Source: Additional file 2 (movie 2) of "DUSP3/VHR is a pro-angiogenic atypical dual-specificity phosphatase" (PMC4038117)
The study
The authors lower DUSP3 (also called VHR) with siRNA in primary human umbilical vein endothelial cells (HUVECs), and also make Dusp3 knockout mice, to test whether this phosphatase has a role in angiogenesis.

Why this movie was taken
It is the DUSP3-knockdown half of a pair; the other movie shows cells given non-targeting siRNA. HUVECs transfected 72 h earlier with siDUSP3-1 were seeded on solidified Matrigel in chamber slides and put at once on a Nikon A1R microscope at 37°C and 5% CO2. Single panel, greyscale transmitted light (called phase contrast in the paper), no fluorescent marker. One image every 10 min is stated; total duration is given as 12 h in the text and 16 h in the caption, and the frame count fits neither exactly. No clock, scale bar or label is visible in the frames shown, so the condition rests on the caption and file number.

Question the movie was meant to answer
How do endothelial cells with lowered DUSP3 behave and arrange themselves on Matrigel over time?

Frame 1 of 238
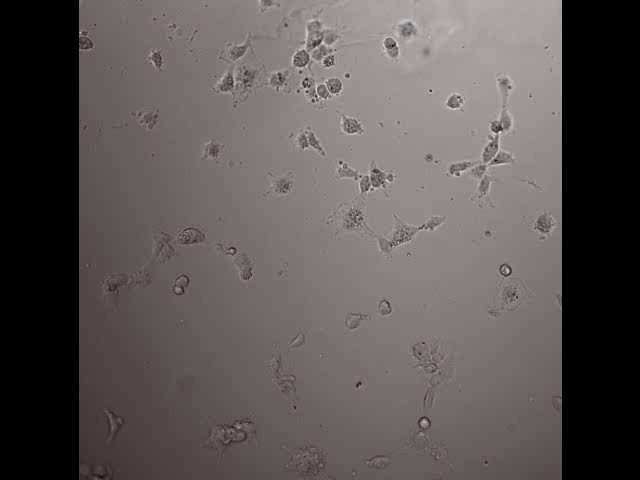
These are primary endothelial cells from human umbilical vein, settling on Matrigel, a soft gel rich in laminin and collagen IV. On this matrix, endothelial cells normally grip through integrins, pull with actomyosin, migrate toward one another and join into cords around open meshes within hours, a simplified model of capillary patterning. According to the caption, siRNA has lowered DUSP3 here. In other cells this small phosphatase dephosphorylates ERK and JNK (PMC2413255), so the experiment asks whether cells with less of it still spread, find partners and build a network.

The population is already between attachment and assembly. Several cells remain round, some with blebs or small vesicle-like bodies beside them, which could mean incomplete spreading or stress. Others have flattened around a granular centre and put out fine, spiky processes, so adhesion and protrusion work in at least these cells. A few have elongated and joined end to end, forming a branched side chain of spindle-shaped cells and a short granular row linked by thin bridges. Wide cell-free gaps separate these groups, and no closed mesh exists. This much spreading suggests that some time passed between seeding and the first image. The sparse density may itself limit networking, and one frame cannot assign any feature to DUSP3 loss.

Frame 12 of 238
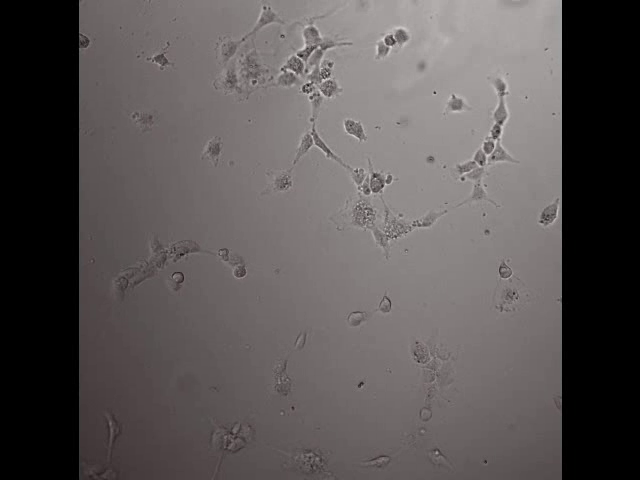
The cells are now moving from isolated clusters to a connected network, so lowered DUSP3 has not blocked protrusion or partner-finding here. The central pair first sends a process to the cluster beside it; that link thins or lets go, then returns as the pair reaches a second cluster on its other side. The pair now forms a fork, its two cells drawn into taut spindles, as expected if actomyosin pulls against new adhesions. Last, a cell of the side chain meets the end of the granular row through a fine bridge, leaving a large arc that is still open. Elsewhere, separate cells draw into a thick cord and extend toward a rounded pair.

Some formerly round cells have become angular or elongated, so they were probably late spreaders rather than dying. One oval cell in the side chain was replaced by two round ones, possibly a division, though overlap could look the same. Each real image is repeated two or three times, so all this took four real steps, about 40 minutes. Only the control can show whether it is slowed.

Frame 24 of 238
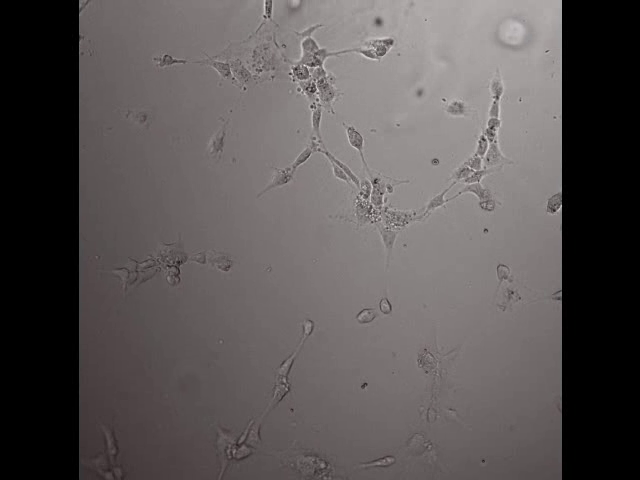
The network is growing by recruitment: isolated cells reach for neighbours, attach, then lengthen along the new link. A lone cell beside the fork sends a thin process to the central cluster early on and keeps it, becoming teardrop-shaped while its body barely moves, so protrusion comes before any migration. The upper cluster likewise pushes an arm out to a rounded clump beside it and keeps hold of it, and late in the interval a small stellate cell joins the flattened group at its side. Two separate cells become a cord reaching the cluster below.

Existing links are also remodelled. The granular central cells draw in their spread edges and pack together, while a cell beneath them extends toward two unattached neighbours. Two spindles now lie side by side in one arm of the fork, and the bridging cell contacts the side chain at a second site. Contractility is probably tightening these strands; matrix strain, secreted cues or random probing could guide the reaching. The large arc remains open, so early connection succeeds here but no mesh has closed.

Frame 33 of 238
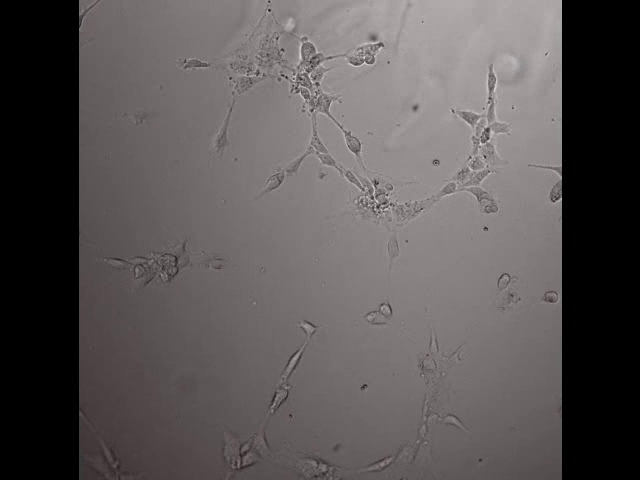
The network closes its first mesh by adding a second strand beside an existing one. The teardrop cell beside the fork, already tied to the central cluster, extends its opposite end to the upper cluster. A cell there becomes drawn out to meet it, and the link persists, enclosing a narrow space about 1.8 hours after imaging began. The bridged cell stays nearly in place, so it is probably held under tension from both ends.

Elsewhere, recruitment involves whole-cell movement. The isolated cell near the side chain polarises, crosses the gap and attaches. The cell beneath the central cluster moves its body outward as a spindle, keeping a thin tether behind and reaching the rounded pair with a fine process. The bridging cell moves up against the chain, narrowing the slit between its two contacts, while the outlying cell beside the flattened group is drawn inward. Contractility and active migration could both contribute.

The large arc is still open, but these cells can complete a mesh despite siDUSP3 treatment; whether they do so more slowly needs the control.

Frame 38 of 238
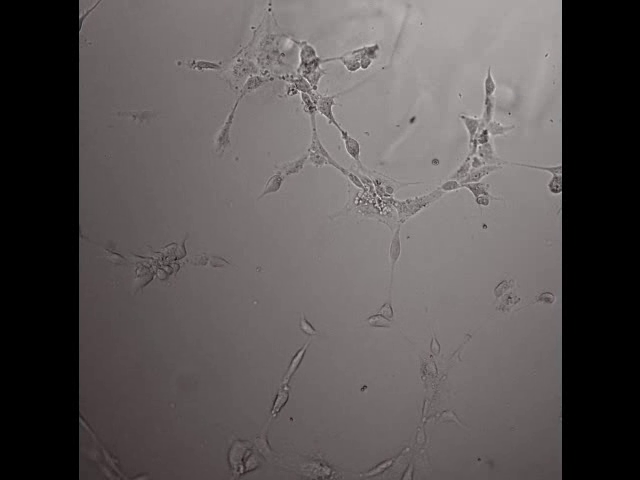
The network is extending by long-range links, and cells under tension are changing shape. At the far side of the chain, a neighbouring cell lengthens a slender process across the gap and by the end appears to meet a fine extension from the chain. Its body hardly moves, so protrusion leads here too. The spindle beneath the central cluster thickens its link to the rounded pair, whose nearer cell becomes pointed along it, consistent with tension transmitted through a new adhesion. A lower group also sends a thin process toward a separate pair, where one rounded cell flattens against its granular partner.

The chain meanwhile compacts: its splayed side cell is drawn in toward the main strand, probably by contractility and cell–cell adhesion. Not every link holds, since the end cell of the lower cord narrows and its connection thins, perhaps detaching. The first mesh persists and the large arc stays open. Images repeat, so this probably spans only two real steps, about 20 minutes.

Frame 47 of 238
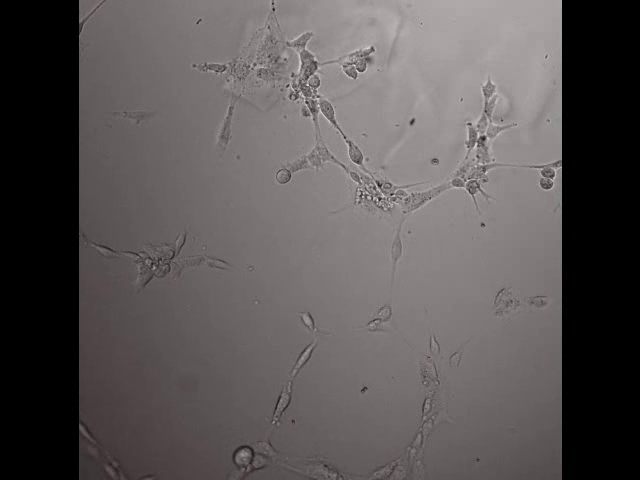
The network is now consolidating its links while a few cells round up, at least one probably to divide. The long bridge reaching the side chain has held and thickened for half an hour, supporting a real adhesion. An oval cell beneath its far end is replaced by two equal round cells in the last step, as expected from cytokinesis, though a hidden neighbour could look the same. The tip cell of the fork changes abruptly from a tapered shape to a smooth sphere still attached to its partner, and a larger cell at the lower junction swells up into a sphere over the same period. For both, mitotic rounding or loss of matrix grip is possible.

Tension is probably reshaping the chain and mesh: the chain's end and side cells draw inward, and the upper bridging cell becomes a smooth spindle. The chain's lower side cell still probes, growing spiky processes into the gap. By contrast, the lower group's process toward the separate pair withdraws, and the flattened group's link to the outlying cell beneath it thins or breaks. Siting links thus looks like trial and selection. The large arc stays open over three real steps, about 30 minutes.

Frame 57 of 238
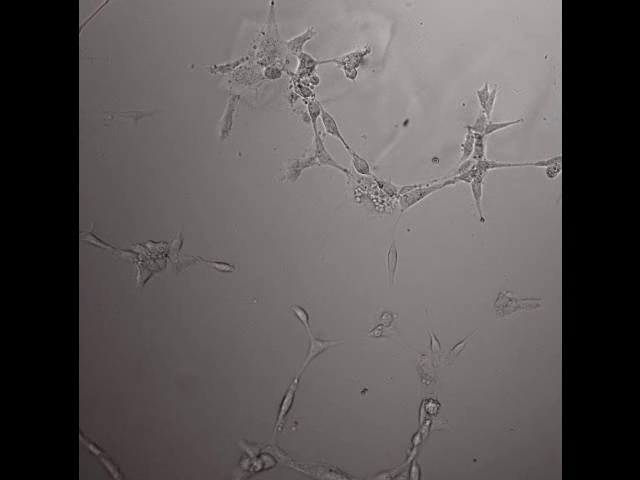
The network is swapping links while cells divide within it. The sphere at the fork's tip elongates, pinches into two equal cells about 40 minutes after it rounded, then flattens into a spiky spread, so it had rounded to divide. The large sphere at the lower junction is replaced within one step by three small round bodies that then spread; two daughters beside a hidden neighbour, or a three-way division, could both give this. Some cells under siDUSP3 therefore complete division and re-adhere.

The side chain's long bridge breaks at the first step, just after the oval cell at its far end was replaced by two. A stub about half as long stays on the chain for roughly 30 minutes, and the gap then closes along the old line as a tapered cell body appears at the far end, probably a re-spreading daughter. The surviving stub may hold the route; a persisting cue or aligned matrix could help. A process from the central cluster also reaches the chain and tightens into a second strand, while the chain's probing spikes resolve into one tapered arm. Conversely, the spindle below loses its tether to the rounded pair.

One cell in the lower group's strand becomes a rough, blebby ball, possibly dying or dividing. The first mesh persists and the large arc remains open.

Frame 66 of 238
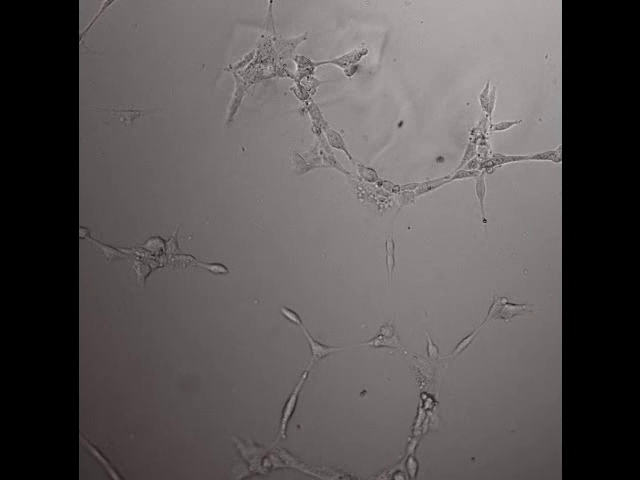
A cell divides in the open while its neighbours assemble a second, much wider mesh. The isolated spindle beneath the central cluster shortens to an oval, rounds into a sphere, splits into two equal spheres and then re-elongates as two cells in line, all within about 40 minutes. Mitosis and re-spreading clearly proceed in this cell despite siDUSP3. A fine strand to the cluster persists during rounding, probably a retraction fibre. The daughters separate along the former spindle axis; in other cells, such fibres help orient division (PMC7521479).

Below, the three-armed cell extends to the rounded pair, apparently completing a ring through the lower cord and lower group, though some links are very thin. A slender cell beside it also reconnects the separate flattened pair. The blebby cell remains a lobed, dark-edged ball in one place without scattering fragments, so dying and prolonged blebbing both remain possible.

The flattened group beside the upper cluster compacts and its side cell joins it, while the first mesh narrows as its strands converge, probably under contractile tension. The large upper arc remains open.

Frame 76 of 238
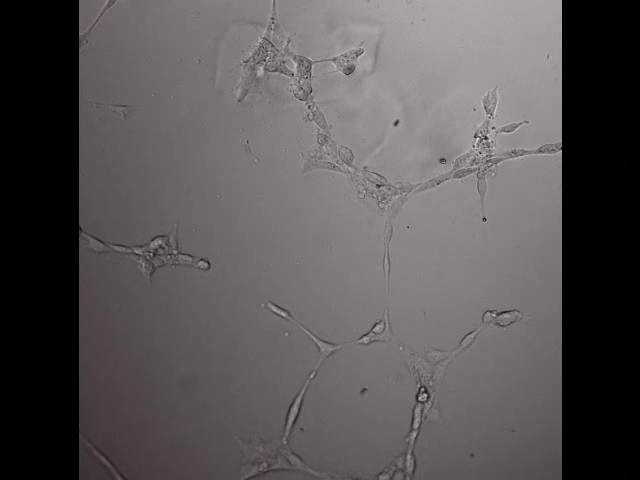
The two daughters of the recent division are becoming a bridge between the upper network and the lower ring, so division here supplies a cell to each end of the link. The upper daughter's thin connection to the central cluster thickens early into a broad arm, supporting a new or reinforced adhesion. The lower daughter then lengthens a fine process while a cell of the rounded pair sends a pointed one toward it. Their tips now nearly meet, but a short gap is still visible. Matrix strained along the line between them, or secreted cues, could guide this.

The pair itself stretches along the ring, as expected once tension runs through its links. Tension probably also draws in the flattened group's edges and narrows the first mesh almost shut. The separate flattened pair loses its spread edge and compacts, and the tip cell of the isolated side cluster rounds and is pulled inward. The ring persists around the lobed, blebby cell on its strand, so that cell's loss of spreading has not broken it; the large upper arc remains open.

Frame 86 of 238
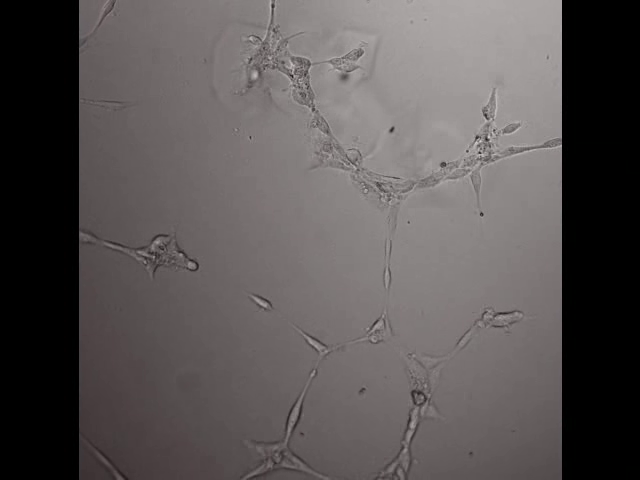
The two division daughters nearly complete the bridge, bringing the upper network up to the lower ring. The lower daughter's fine tip and the ring cell's process come together early, but the thread between them stays at the limit of what can be seen, so firm adhesion is not yet shown. The daughter's body shifts toward the ring while the receiving pair is drawn into a compact, three-cornered node, as expected if its other contacts, and perhaps this one, bear tension.

Cells elsewhere trade spread area for tension. The broad cell at the lower corner of the ring keeps its fringe until near the end, then pulls it in to become a star with taut arms. The flattened group likewise reduces its sheet to thin processes, while strand cells beside the central cluster line up and lengthen. Actomyosin probably drives this.

Not all movement is inward: the outer cell beside the ring steadily moves away, stretching its tether to a thread, roughly toward the isolated side cluster, whose own tip still retracts. A cue from that cluster is possible, but random migration would look the same. The large upper arc remains open.

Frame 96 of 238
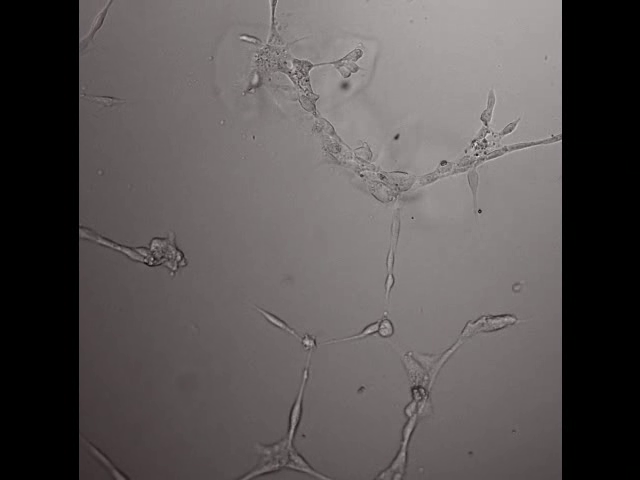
The network is losing grip at two junctions of the lower ring. The tapered cell at the ring's outer corner stretches, then collapses within one real step into a small, knobbly ball. Its rough surface fits mitotic rounding poorly, leaving failed adhesion or early death as the likelier causes. Its neighbours still end at or close to it by thin threads, so the ring is weakened but not clearly open. The outer cell first elongates, then shifts back toward this junction, reversing its earlier departure.

The daughters' bridge also remains tenuous at its lower end. The receiving cell withdraws its pointed process and changes from a three-cornered node to a smooth, rounded body, leaving only a barely visible thread above it. Lost pull from above would explain this, as would rounding from within.

By contrast, cells around the central cluster fuse visually into a thicker cord, with one smooth, spread cell at the bridge's root. The isolated side cluster contracts into a lumpy mass. With siDUSP3, links form readily here but thin ones remain fragile; only the control shows whether that is unusual.

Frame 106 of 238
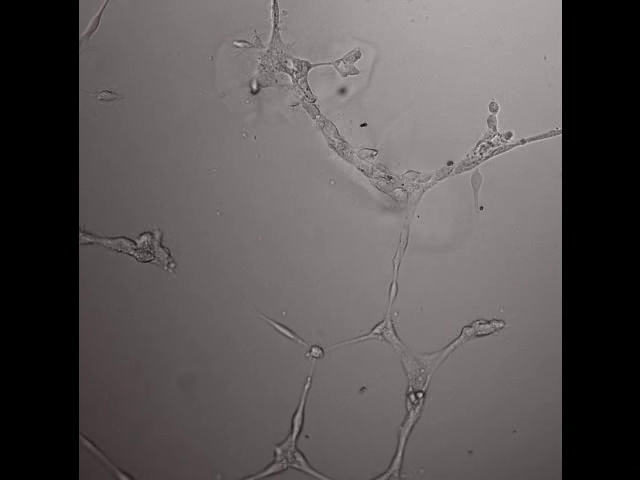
The network repairs the weak end of the daughters' bridge. The receiving cell, smooth and round at first, becomes two-lobed, rounds again, then flattens into a pointed node with continuous arms to the bridge, the ring and the broad granular cell beside it. Lost pull alone looks too simple an explanation for its earlier rounding: the lobed stage could be a division, though its close partner could overlap to look the same. Re-spreading probably restored adhesion, giving the bridge its first clearly continuous lower end and letting tension run through.

At the bridge's upper root, bulging cells are drawn into a narrower cord that meets the bridge in a clear Y, and the ring's lower corner cell pulls in its last spread edges. Both fit actomyosin contraction.

Cells on the side chain's short branches round up. One tapered tip cell abruptly becomes a dark, blebby ball with small bodies around it, then draws in against its base; early apoptosis and reversible blebbing are both possible. The tip beside it rounds only at the end, so division, detachment or death remain possible. The ball at the ring's outer corner neither fragments nor re-spreads, leaving its fate open. The large upper arc stays open.

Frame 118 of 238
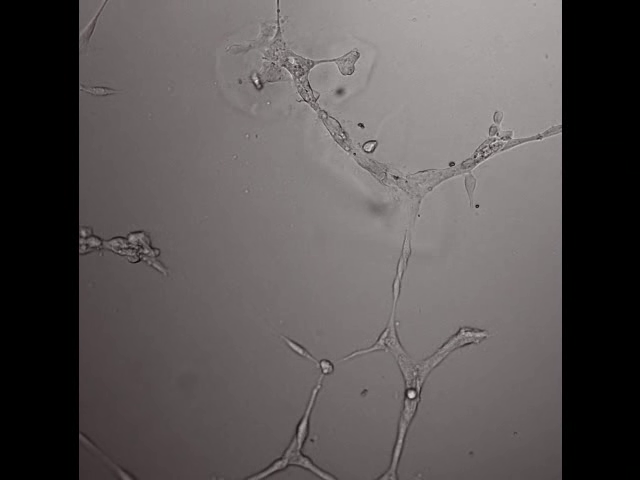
The network is tightening its existing links rather than adding new ones. Between the central cluster and the bridge, bulging cells are drawn into a narrower, smoother cord, and the bridge's upper root becomes a taut three-way web. Actomyosin contraction and cells sliding past one another could both do this. The cord pays for it by thinning to a neck at its far end, while one small cell left beside it rounds and sharpens in outline, probably losing adhesion.

In the lower ring, the corner cell smooths into a slim three-armed node and the side branch shortens steadily toward its base. The ball at the outer corner turns smooth and shifts inward with the spindle attached to it, so it still seems to be mechanically coupled, though its link to the upper node is fading. The lobed, blebby body on the ring's other strand also changes, turning within one or two steps into a single smooth, refractile sphere. A blebbing cell that rounds up would look like this; swelling before death is the alternative.

On the side chain, the rounded tip lengthens again and the blebby ball beside it becomes angular and puts out points, both without fragmenting, which argues against their death. The isolated side cluster becomes lumpier. The large upper arc stays open.

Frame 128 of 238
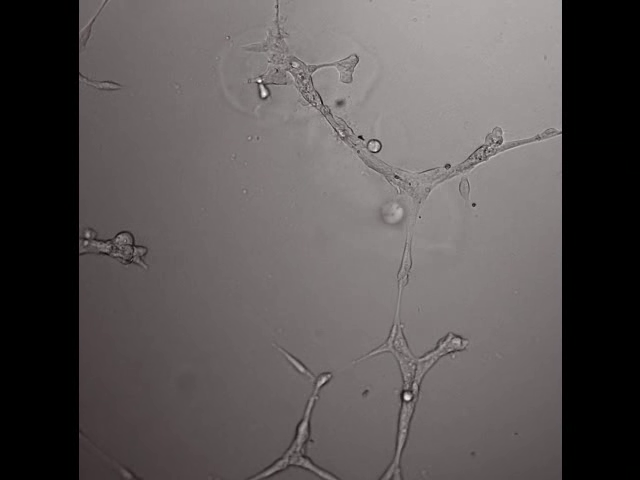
The network is shortening along its strong cords while the lower ring opens at its weakest link. The upper node withdraws its arm from the rounded corner cell, leaving a clear gap, then sends a finer process back whose faint tip may just be reaching it. The corner cell meanwhile becomes tapered in line with the strand below, so it is alive and adherent. With the upper link gone, tension from the remaining strand probably draws it out.

In the bridge, the two daughters gather into one overlapping mass, leaving a long thread below. The cord to the central cluster narrows and smooths, consistent with continued contraction and cell alignment. The cell left beside it briefly extends a point, then becomes a sphere, which suggests lost adhesion, though mitotic rounding is possible.

Free ends also draw in. The side chain's branch cells round up together and are pulled down against the arm, so the chain is collapsing into a single cord. The lower side branch shortens to a lumpy tip, and the isolated side cluster retracts, with one cell bulging out. Over these four real steps, about 40 minutes, links are mostly lost or shortened.

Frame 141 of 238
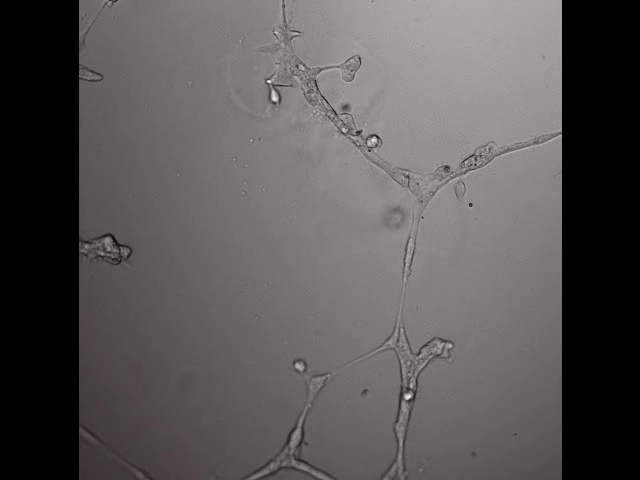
The network re-closes the lower ring, so its open side was a gap under repair. The upper node's fine process advances to the corner cell, which flattens into a triangle with one point drawn toward it. The link then persists and thickens, as expected from a new adhesion coming under tension. The break lasted roughly half an hour.

In the step when the corner cell flattens, the outer spindle attached to it collapses into a small sphere and stays round. The corner cell may have lost one anchor as it gained another, but which came first is unresolved. The sphere could be dying, detached or, less likely given its size, in mitosis.

The bridge's daughter mass shifts toward its upper root and draws into a slender spindle, probably under tension. Beside the central cluster, one cell bulges out of the cord while the rounded cell nearby remains spherical without dividing, leaving lost adhesion more likely. The lower side branch and isolated cluster keep retracting, so unanchored ends shorten while the ring regains a link.

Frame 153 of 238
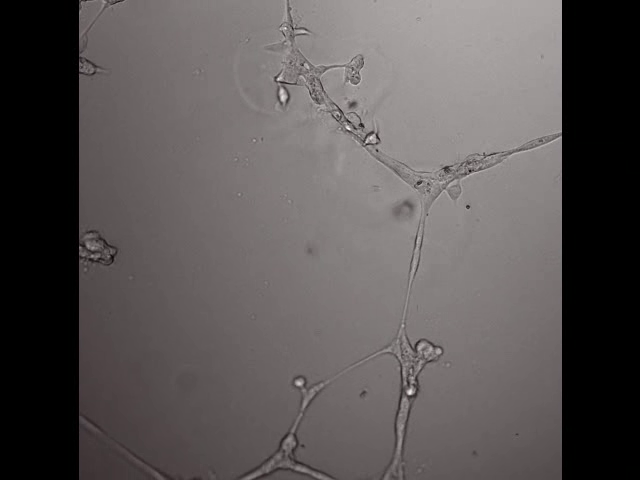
The network keeps its repaired ring and draws loose cells back into its cords. The sphere beside the upper cord, round since well before this interval, first turns angular, then puts out spiky processes while touching the cord. Re-adhesion would do this, but the spikes point away from the cord and out of its plane, so blebbing or failed spreading remains possible. The teardrop cell beneath the side arm likewise shifts up against the cord and broadens there, while the arm's bulging cells flatten into line. New cell–cell adhesion plus actomyosin tension could produce both changes.

In the ring, the corner cell slims from a triangle into a small fork along the renewed link, as expected under tension. The small sphere stays attached to one prong, and the other sphere stays lodged on the opposite strand; neither spreads or fragments, so their fates remain open. The spindle below the corner shortens into a bulge at its junction. Unanchored ends still contract: the lower side branch balls into rounded lobes, and the isolated cluster retracts further. The large upper arc stays open.

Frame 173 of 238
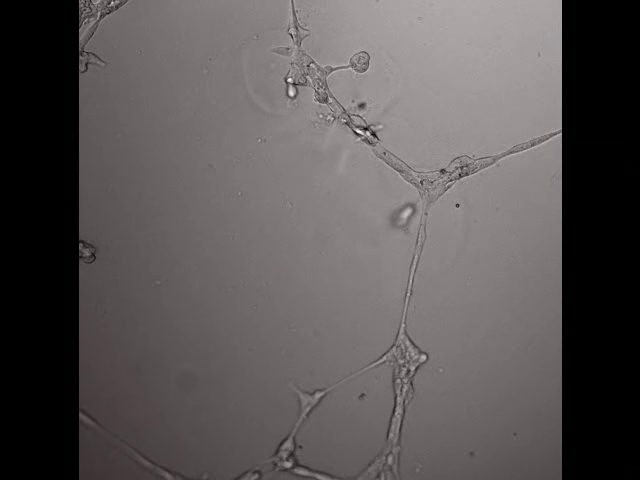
The network is now absorbing its rounded, loosely held cells back into the cords. The small sphere at the ring's corner becomes oval and then flattens along its prong within about two real steps, so it was alive and its loss of adhesion was reversible. Within about the same 20 minutes, the sphere on the opposite strand loses its sharp outline and merges into the cord, where the blebby body had sat for hours. Re-spreading would explain this, though neighbours could instead have engulfed a dying cell. The lobed side branch also spreads into the upper node, so that branch was not simply retracting. The spiky cell on the upper cord lies down along it but stays bright and irregular, so whether it is joining is unclear.

The teardrop cell beneath the side arm rounds, is replaced by two small spheres, and disappears into the cord as a low flap. This fits division followed by re-spreading, though blebbing could mimic it. Cell–cell adhesion and spreading probably draw these cells in, smoothing the cords.

Not every cell benefits: small round bodies appear beside the upper cord, suggesting a blebbing or dying cell, yet the cord holds. The stalked clump beside the upper cluster balls up and the isolated cluster retracts.

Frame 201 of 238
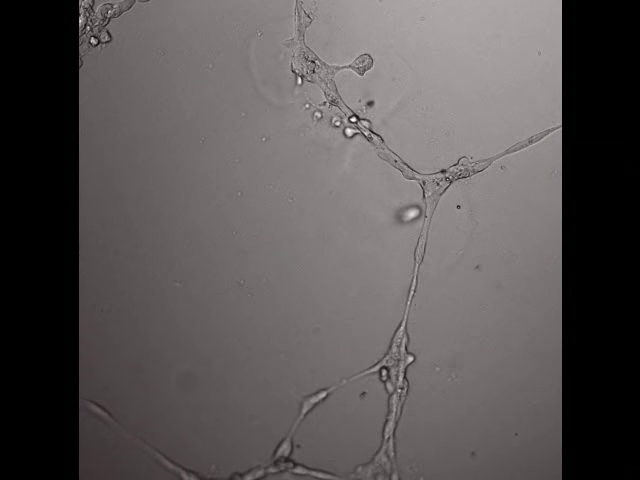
The network keeps streamlining, but one cell on the upper cord now appears to be failing rather than joining it. The spiky cell loses its points and draws into bright, rounded lobes, while the small round bodies beside it become clearer and persist, which fits blebbing and probable apoptosis; incomplete detachment remains possible. The cord beneath stays continuous, so the neighbours probably carry the load.

In the ring, the corner cell withdraws its free prong and aligns as a smooth spindle between its two anchors, as expected under tension. The upper node narrows along the bridge, while a small, dark-edged body appears at its inner side late on, possibly a dying cell or extruded fragment.

The balled clump on its stalk changes shape only briefly, its tip becoming teardrop-shaped, without spreading or gaining a new contact. The isolated cluster retracts out of view. With so few partners left across the large arc, it stays open.

